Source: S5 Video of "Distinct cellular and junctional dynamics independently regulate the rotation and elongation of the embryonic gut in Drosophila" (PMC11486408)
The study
The authors combine genetic changes, live imaging, organ culture and computer models to ask how different shape changes of one epithelial tube, the embryonic hindgut, are controlled during the same period of development.

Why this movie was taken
It shows a living embryo in which wild-type Myo1D (also called Myo31DF, a class I myosin) is overexpressed in the hindgut epithelium with byn-Gal4, for comparison with a wild-type embryo filmed the same way. Green is myr-GFP (cell membranes); magenta is RedStinger (nuclei); both are driven in the hindgut epithelium by Gal4. Single panel, viewed from the dorsal side, anterior at the top. Laser scanning confocal imaging at 23–25 °C, starting at late stage 12, one time point every 5 min, 0 to 120 min (clock at lower right). No scale bar in the movie.

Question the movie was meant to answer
How do the shape and orientation of the hindgut, and the arrangement of its cells, change over two hours when Myo1D is overexpressed?

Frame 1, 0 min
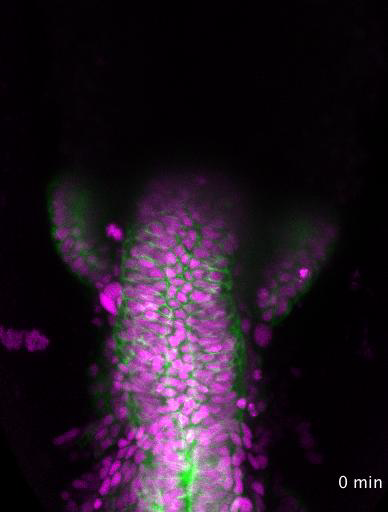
The system is the embryonic hindgut, a single-layered epithelial tube that links the posterior midgut to the anus. Its cells point their apical surfaces toward a central lumen. In wild type, the tube starts bilaterally symmetric, with its front end hooked ventrally. It then rotates about 90° to the left, turning the hook into a rightward curve, while it also lengthens and narrows through cell rearrangement. Earlier work attributes the rotation to chiral cell shape and cell sliding, with Myo1D setting the dextral direction. Here the hindgut cells make extra Myo1D, which tests whether more of this actin-based motor changes the twist, its timing, or the tube's other shape changes.

At late stage 12 the hindgut is still broad, straight and nearly symmetric about the midline, so no clear rotation is visible. Along its flanks, RedStinger nuclei and myr-GFP membranes run crosswise, showing tall columnar cells in side view. Down the middle, smaller polygonal outlines are probably cells cut across their long axis. Posteriorly, concentrated myr-GFP in the midline probably marks apical membranes lining the lumen. The anterior end fades, consistent with it curving ventrally out of focus. The paired flanking arms are probably Malpighian tubules; the scattered labelled cells outside the tube cannot be identified here.

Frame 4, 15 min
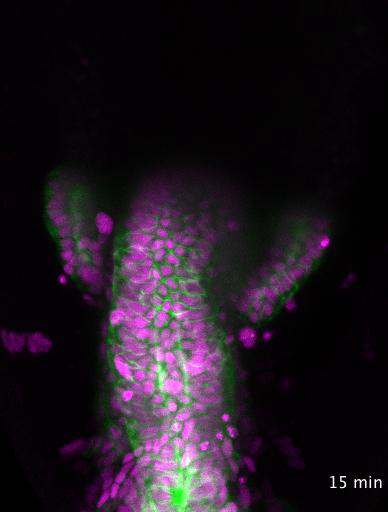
The hindgut has begun to lose its left-right symmetry while its trunk is drawn toward the anus. The mid-anterior part shifts toward the embryo's left, mostly because the right flank hollows beside the right tubule; the left flank bows only slightly. At the same time roof cells, side walls and rectum in the posterior half move backward by about two nuclear lengths, mostly within 15 min, whereas the front end stays put. Labelled cells far to the left barely move, so drift of the whole embryo does not explain this. The last part of germ-band retraction probably pulls the posterior gut backward and stretches the tube.

The columns of nuclei along the dorsal roof start parallel to the midline and now lean left by about 4°, which fits the start of normal dextral rotation. The roof has hardly moved relative to the side walls, so twisting and bending cannot yet be told apart.

The middle of the trunk narrows by roughly a tenth, while the front half hardly does; stretch or early cell rearrangement could explain it. In mid-tube, myr-GFP resolves into two lengthwise lines flanking a strip of nuclei, probably the apical membranes of the side walls where the section grazes the lumen's roof. The side-wall cells remain columnar.

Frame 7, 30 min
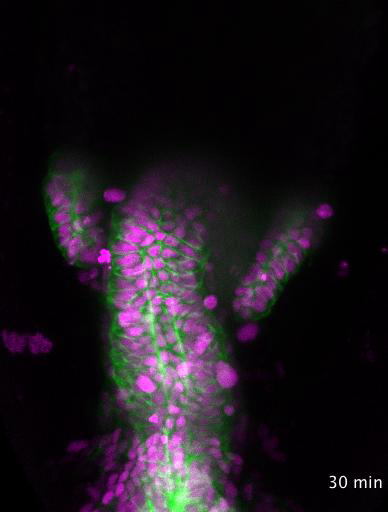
The hindgut keeps shifting leftward at about its earlier pace, and the cells of its dorsal roof now visibly slide. The columns of roof nuclei tilt from about 4° to about 12° off the embryo's axis, the largest change so far, and the roof begins to lie left of the middle between the side walls. Bending alone would carry roof and walls together, so this supports true axial twisting. In wild type, such leftward sliding relative to posterior neighbours drives the rotation, mostly without junction remodelling (PMC5997448).

The paired myr-GFP lines, probably the apical membranes of the two side walls, reach farther forward and slant left with the tube. Turning may have brought more of the lumen into the plane.

Cell rearrangement has also begun in the roof: two nuclei that were neighbours in one column draw apart as a nucleus from the next column moves in behind the front one. The front half advances, so the tube is lengthening, although the trunk narrows little. In the anterior half, the right side-wall cells run obliquely while the left ones lie more crosswise.

Rounded, strongly RedStinger-positive bodies change position around the tube, possibly macrophages carrying engulfed hindgut cells.

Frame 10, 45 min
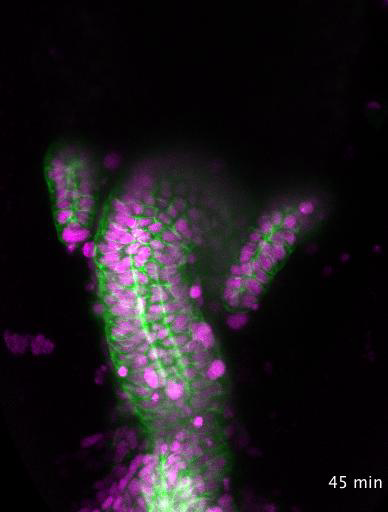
The hindgut keeps turning at a steady rate, and its front half now arcs to the embryo's left. Both walls move left together step by step, the right one growing more concave, while the labelled cells far to the left stay put. The roof nuclei slide farther left than the side walls, so that the roof now lies about a tenth of the tube's width left of centre; this means real twisting accompanies the bend. Their columns tilt only a little more, to about 16°. Dim signal on the right of the front fits a ventral hook swinging rightward, the normal dextral outcome, though one plane cannot prove it.

Both apical lines bend with the tube and remain parallel, so the lumen and columnar walls turn as a coherent epithelium. In the roof, a nucleus that started in the neighbouring column now lies between two former neighbours along the tube, an intercalation that would lengthen and narrow it. Posteriorly the tube draws in on its left, and part of its midline loses sharp apical signal, perhaps by leaving the plane.

The left tubule looks slimmer, and both tubules show two nuclear rows flanking a membrane line, probably as their own cells intercalate. Small RedStinger-positive bodies near the left tubule relocate within minutes. Larger ones on the hindgut change shape and shift by about a cell length, so motile cells such as macrophages are plausible for both.

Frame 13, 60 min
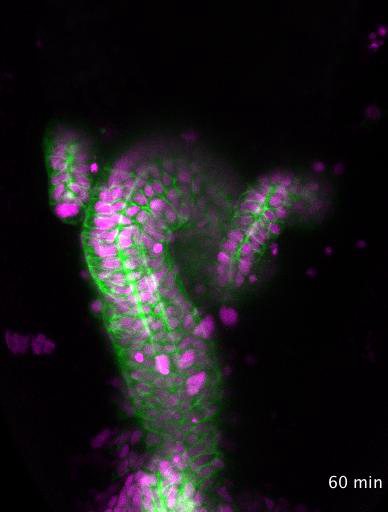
The hindgut continues its dextral turn, and the rightward curve of its front end is now clear. The left wall bows outward step by step, the right wall deepens into a sharp notch, and cells just in front of the notch come into focus extending toward the right tubule. The left apical myr-GFP line now bends rightward at the front too, so the lumen follows the curve. This strengthens the case that the ventral hook is swinging rightward and up into the imaging plane, although bending contributes.

In the middle of the trunk the columns of roof nuclei barely tilt further, so the shape change there is now mostly convergence and extension: the same group of roof nuclei becomes about a tenth longer and a tenth narrower in this interval. The tube is slimmer, its front and the tubules move forward, and side-wall cells remain columnar. Cell rearrangement in the roof therefore probably drives this narrowing, rather than wall thinning. Extra Myo1D evidently does not block or reverse normal handedness.

The large RedStinger-positive bodies shift in different directions over the hindgut, so they are poor markers of its rotation.

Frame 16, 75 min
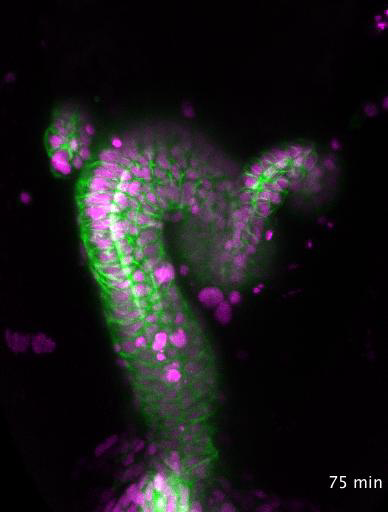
The hindgut's rotation carries on mainly at its front end, which now forms a clear rightward arch, the normal dextral outcome; the leftward shift of the middle trunk is slowing. At each time point, more cells of the front segment come into focus between the main tube and the right tubule, with membranes fanning across the curve. This is expected if the formerly ventral hook is still swinging right and up into the plane, so bending in place alone explains it less well. The notch on the right wall opens into a smooth concavity.

The tube also lengthens: its front moves forward, while the bright tissue near the anus recedes backward (partly, perhaps, by leaving the plane), and the posterior half narrows by about a tenth. Rotation and elongation therefore overlap in time, but probably rest on different cell behaviours. In wild type, rotation comes from cells sliding past their posterior neighbours with few junctions remodelled (PMC5997448), whereas elongation is attributed to intercalation.

The left apical line stays sharp beside tall columnar cells, whereas the right one is fragmented, probably because the turning tube is cut obliquely. The left tubule shortens in view and the right one curves outward, consistent with being carried along or tilting.

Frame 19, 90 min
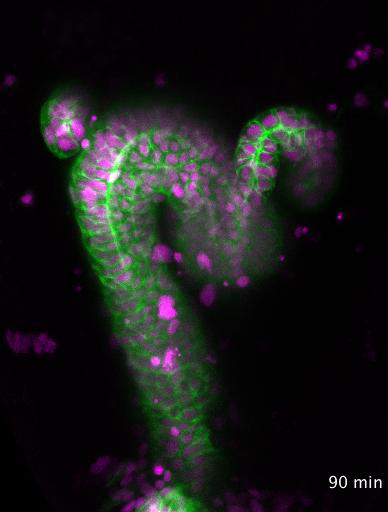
The hindgut is now consolidating its dextral shape more than gaining new rotation. The left wall bulges only slightly further, while the front arch and the concavity beneath it both advance. The tube is therefore still elongating, and its posterior half narrows a little, fitting continued cell rearrangement.

In the arch, the fanning membranes give way to polygonal outlines around single nuclei. A second myr-GFP line also emerges along the arch beside the left apical line, which curls over it. Together these are probably the two apical edges of a lumen following the curve, so the once ventral hook now lies more fully in the plane. Farther back the apical lines fade and compact outlines replace crosswise cells, probably because the section now grazes the roof; a change in cell shape cannot be claimed.

The right tubule curls into a hook, with two nuclear rows flanking a sharp midline membrane, as expected of a slim tube with a narrow lumen. The left one rounds up in view, probably cut across. The epithelium stays continuous, so extra Myo1D has not visibly disrupted it.

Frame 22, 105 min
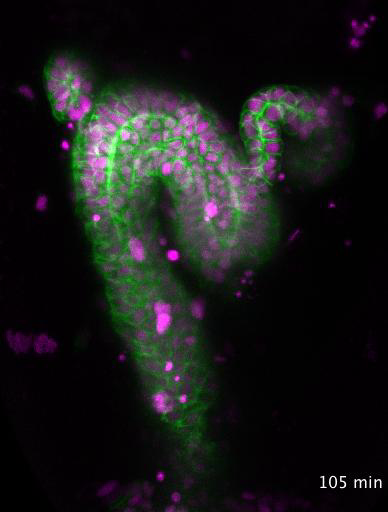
The hindgut now extends its dextral hook more than it turns further left. The left wall barely bulges more, while the arch and the concavity beneath it advance steadily and labelled cells far to the left stay put. The tube is therefore still elongating, probably through cell rearrangement; its posterior half looks only slightly slimmer, and the anal tissue fades out of the plane.

Columnar cells sharpen around the arch's outer wall, and a pair of myr-GFP lines, probably apical edges, now descends its right limb. With the inner and outer lines at the bend, they suggest a continuous lumen around the hook, so the front segment is still rising or tilting into the plane. The epithelium stays coherent, and handedness stays normal despite extra Myo1D.

Both tubules are carried forward, and the left one looks longer.

Large RedStinger-positive bodies stretch, round up and move within minutes, which fits macrophage-like motility.

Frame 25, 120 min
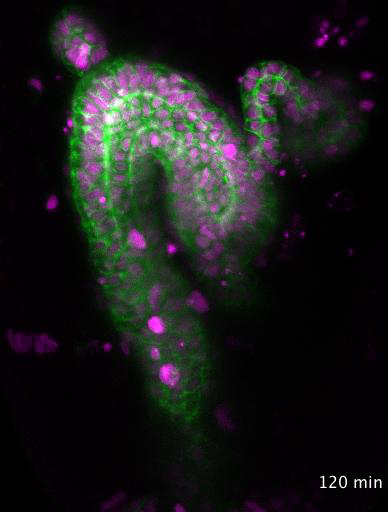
The hindgut finishes the movie still elongating within its dextral hook, with little further leftward turning. The arch, its concavity and both tubules move forward at each time point, while the left wall and the far-left labelled cells barely move. The posterior half does not clearly narrow, so some of this advance may be tissue sliding forward or feeding through the bend rather than local intercalation.

Paired apical myr-GFP lines sharpen along the left limb and over the arch, with columnar cells outside the outer line. In the right limb they now join in a U, probably where the lumen leaves the optical plane rather than a closed end. The dimmer tissue behind it extends farther back, so the hook's limb is lengthening or still tilting into view.

One RedStinger-positive body advances along the right limb faster than the tissue, supporting independent motility.

Over two hours, extra Myo1D left handedness and epithelial continuity intact; any change in rate or extent needs the wild-type movie.

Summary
The hindgut is a tube of polarized columnar cells whose adhesion lets it change shape without breaking. In wild type, chiral cell sliding set dextrally by Myo1D is known to rotate it leftward, mostly without junction remodelling (PMC5997448), while intercalation lengthens and narrows it. Here, with extra Myo1D, the hindgut is broad, straight and nearly symmetric at 0 min. In the first 15 min its trunk is drawn toward the anus, probably by the end of germ-band retraction, and begins to lean left. It then shifts left at a fairly steady rate until about 60–75 min. Over the first hour the roof nuclei slide left relative to the side walls, so the tube truly twists, and the front end, probably a ventral hook swinging right and up into the plane, forms a rightward arch. From 75 to 120 min leftward movement nearly stops, but the arch and both tubules keep advancing, so elongation outlasts most of the turning. The trunk is about a quarter slimmer at 60 min and about a third slimmer by 90 min. Paired myr-GFP lines, probably apical membranes, follow the curve, suggesting a continuous lumen. The epithelium looks intact throughout.

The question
Largely answered for this embryo. For shape and orientation, a wide, straight tube (0 min) leans left (30 min), arches rightward (60 min) and becomes a long, slender dextral hook (90–120 min). For cell arrangement, nuclei of the mid-trunk roof can be followed for the first hour. Their columns tilt left from about 0° to 17°, mostly by 40 min, and the group grows about a quarter longer and a fifth narrower. At least one nucleus moves between two former neighbours. Sliding and intercalation thus occur together with extra Myo1D. Later arrangement, and cells on the ventral side, remain unclear because the section changes. A wild-type embryo filmed the same way also forms a dextral arch by about 60 min, and tracked wild-type roof nuclei tilt and extend by similar amounts. Extra Myo1D therefore does not grossly change handedness, turning or elongation here; smaller effects on rate or extent would need several embryos matched in stage and plane.

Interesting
1. Two myr-GFP lines run along the tube and around the arch (30–120 min). I read them as apical edges of the lumen, but they could include boundary cells, which form rows between the dorsal and ventral compartments with strong apical Crumbs (PMC3977972). Confidence is low. Staining for Crumbs and Dead ringer, with z-stacks, would decide; if confirmed, the rows could track twist.

2. The right tubule curls into a hook by 90 min, while the left stays straighter or is cut across; in the wild-type embryo both visible tubules stay nearly straight. Hindgut turning may drag them unequally; confidence is moderate for the difference, low for the cause, because tilt could mimic it and one embryo of each cannot link it to Myo1D. Myo1D mutants with a reversed hindgut should mirror it if the tubules are carried passively.

3. Large RedStinger-positive bodies crawl over the hindgut, change shape and sometimes outpace the tissue. Similar bodies surround the wild-type hindgut, so extra Myo1D is not needed for them. Macrophages carrying engulfed hindgut cells are plausible, as are migrating byn-expressing visceral mesoderm cells. Motility is fairly certain, identity is not. A macrophage reporter, a mesoderm marker and a caspase sensor would distinguish them.

